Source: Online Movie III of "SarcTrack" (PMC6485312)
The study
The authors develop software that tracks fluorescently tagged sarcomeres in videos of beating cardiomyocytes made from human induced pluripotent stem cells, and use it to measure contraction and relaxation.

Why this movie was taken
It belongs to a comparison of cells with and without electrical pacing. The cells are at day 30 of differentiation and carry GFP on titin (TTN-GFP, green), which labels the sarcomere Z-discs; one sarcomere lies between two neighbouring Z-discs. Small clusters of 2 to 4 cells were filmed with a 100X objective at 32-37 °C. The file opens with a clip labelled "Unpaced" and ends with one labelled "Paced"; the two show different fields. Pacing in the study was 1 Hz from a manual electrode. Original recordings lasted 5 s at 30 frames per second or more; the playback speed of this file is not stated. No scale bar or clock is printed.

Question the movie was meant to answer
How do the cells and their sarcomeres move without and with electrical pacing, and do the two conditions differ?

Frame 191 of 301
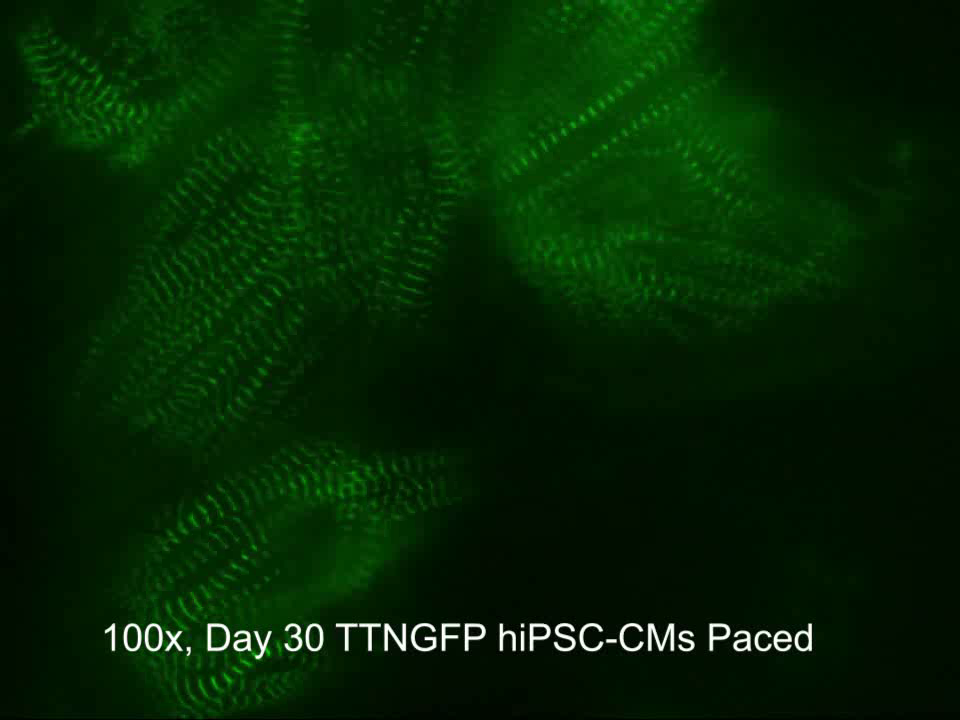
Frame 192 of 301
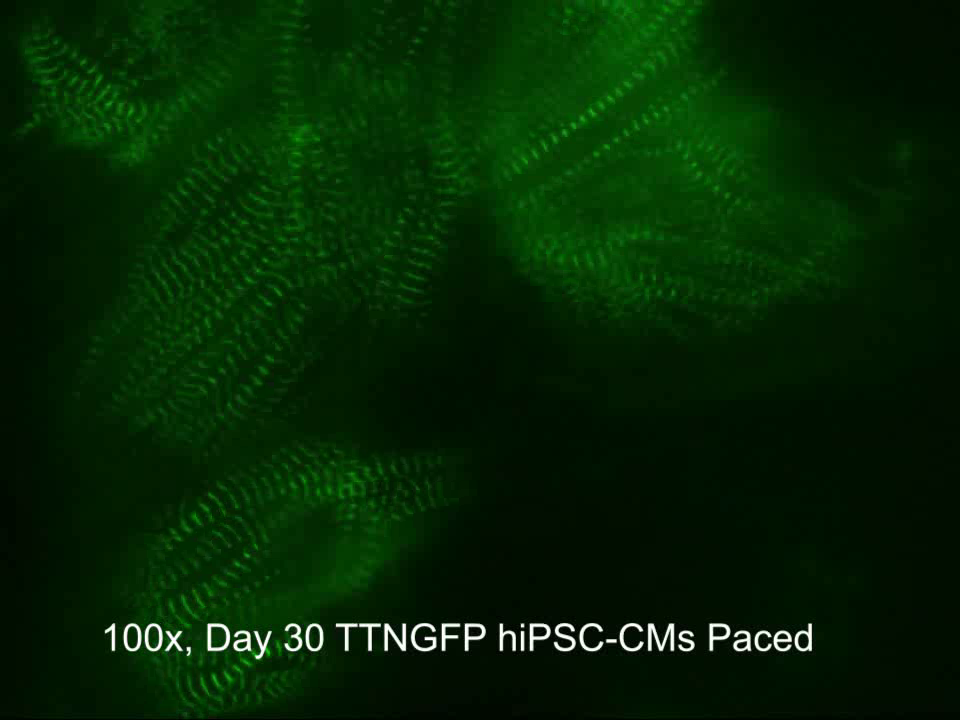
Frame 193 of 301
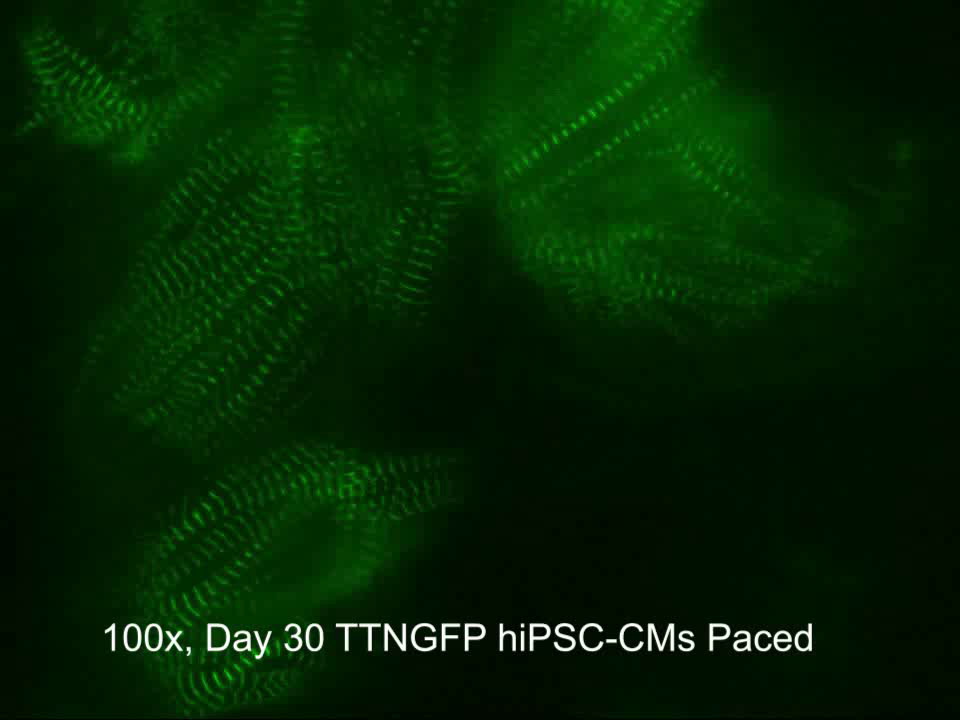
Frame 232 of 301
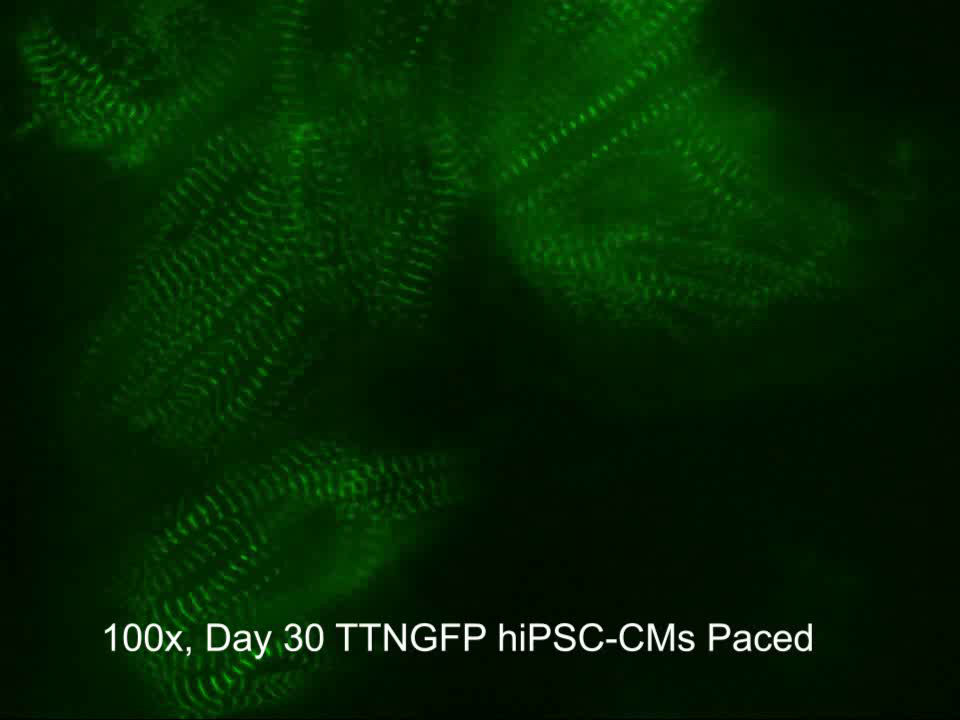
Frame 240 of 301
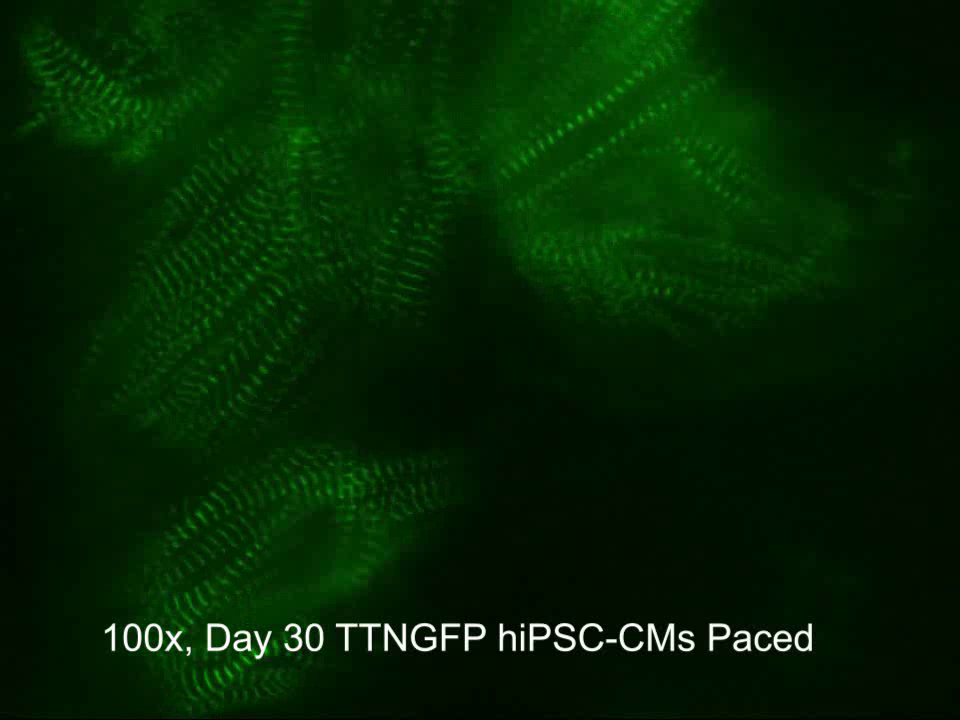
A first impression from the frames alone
Early-relaxing sarcomeres overshoot resting length on every complete beat. Frame-by-frame tracking in the notes shows the elongated cell's upper rows lengthening first. They become several percent longer than at rest near frames 206, 247 and 291, while the curved cell is still short. The same rows do this in all three complete beats, so noise is unlikely. The curved cell looks separated from the elongated cell by a dark gap, so it may not be what stretches these rows. Likelier pullers are later-relaxing sarcomeres in series within the same cell or in the cell above, or strain passed through the substrate. Overextension at the end of contraction is known in other hiPSC-cardiomyocytes. Less clear is why the same rows yield each time, and whether repeated stretch marks sites of titin strain or sarcomere addition.

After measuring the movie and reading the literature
Early-relaxing sarcomeres stretch past rest beside late ones
As beats end in one film of paced human stem-cell heart cells, some stretches of sarcomeres lengthen several percent past rest while others on the same traced line are still short, which fits an already described tug-of-war although the pulling itself was not measured.

Not tested: force, calcium, depth, uncompressed data, or a shuffled null for the pairing below. The cause is therefore inferred. Table 2 of the source was not opened.

The reader saw early-relaxing sarcomeres of the paced clip's elongated cell lengthen past rest. Segment tracking supports a real overshoot but not its regularity. One middle segment clearly overshot in 2 of 4 relaxations (+8.2%, +7.9%; the others -0.9% and +2.1%), a second path in 3 of 4, and a segment in the curved cell in 4 of 4, against rest scatter of 0.3-0.6%. The file has repeated frames and a keyframe rhythm, yet keyframes 205 and 289 carry overshoot of 5-7%.

Independent spectra give smaller values: the upper-band median peaks at +2.2, +2.5 and +4.1% in the three complete beats, and is still -2.2% at the reader's frame 206. Middle-band windows show no consistent overshoot. The same region yields, but individual sarcomeres mostly do not repeat: beat-to-beat correlations are low or negative in the elongated cell.

Is a short neighbour present in series? On the curved cell's path, yes in 4 of 4, though that path crosses an overlap where a Z-disc is missed. In the elongated cell, the middle is long while the upper end is 10-12% short in 2 of 4; in the other two a different segment is long, a choice made after looking. This fits late-relaxing sarcomeres stretching early ones. Against a purely serial account, the whole path exceeds rest by 1.1-3.5% late in relaxation, so outside pull, recoil or projection error may add.

The curved cell is not simply 'still short': its right part overshoots while its left is short.

Single sarcomeres over +5% also occur in 26 of 33 in the Unpaced clip and 78 of 128 in three other movies, against 5 and 6 in rest frames. These are biased maxima, not all at relaxation, and four of twelve paths there exceed rest on average. They show that pacing is not needed for lengthening past rest; they do not test the mechanism.

The source states asynchrony, fits a curve with a flat relaxed plateau and plots field means. The nearest opened paper, PMC13574337, already reports lengthening beyond rest at the end of contraction in human stem-cell cardiomyocytes, through a serial tug-of-war with mixed fixed and random sites. What remains is a change of conditions. Titin strain and sarcomere addition are untestable here. The finding is real in part, and ordinary.

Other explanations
Pull from outside the tracked path (substrate, cell above; the separate curved cell least likely), about 8%: the +1.1 to +3.5% excess of path B speaks for some contribution; untested without force data.
Elastic recoil of early rows, about 7%: allowed by the late window-median peak; does not predict the pairing seen in C (4 of 4) and B (2 of 4).
Tilt or focus change, about 6%: +8% would need roughly 22 degrees of flattening, and neighbours shorten at the same time; no 3D data.
Compression, lateral motion or tracking error, about 4%: residues exist and windows and path B disagree in the middle band, but keyframes 205 and 289 show overshoot.
Fixed weak sarcomeres are a partial modifier, not an exclusive rival: path C sarcomere 11 reached +24, +18, +23, +32% in 4 of 4 relaxations; A and B sites shift. Pacing as a requirement is against the Unpaced clip (26 of 33 sarcomeres).

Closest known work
PMC13574337 (opened; passages, not the whole paper): nearest. hiPSC-CMs; individual sarcomeres frequently lengthen beyond rest (median 0.05 um) while myofibrils do not; popping (>0.25 um) mostly at end of contraction; serial tug-of-war; partly stochastic, more static on stiff substrates. Same: cell type, timing, heterogeneity along a fibre, mixed recurrence. Differs: single patterned cells on 5-85 kPa gels, spontaneous beating, ACTN2-Citrine; here unpatterned clusters, TTN-GFP, a paced clip. Left as new: only these conditions, plus a small whole-path excess in path B that may be projection error.
PMC8523047 Sarc-Graph (opened; passages): reanalyses SarcTrack example movies on glass, notes low synchrony; no overshoot found in passages read.
PMC6485312 (source, opened): asynchrony only.
PMC7687892 (abstract only): warmed neonatal rat oscillations, different trigger.

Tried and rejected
Optical flow not used: ambiguous on periodic stripes. First tracker lost the curved cell's left end and path D at fast onset; re-tracked. Tracked values of +82 to +85% in C are mistracking. Unpaced tracking is poor: quality filter kept 12 of 21, 13 of 17, 6 of 12 and 2 of 10 sarcomeres. I earlier wrote that path averages elsewhere mostly stay at or below rest; counted, 8 of 12 other paths stay within +1%, while U3 +2.3, U4 +7.6, WT top +5.4 and WT left +5.1% exceed it (2 to 10 sarcomeres each). Serial/mutual ratios (R 0.44, 0.34, 0.18, 0.03) rest on three beats and are only indicative; low R leans towards recurrent waveforms.

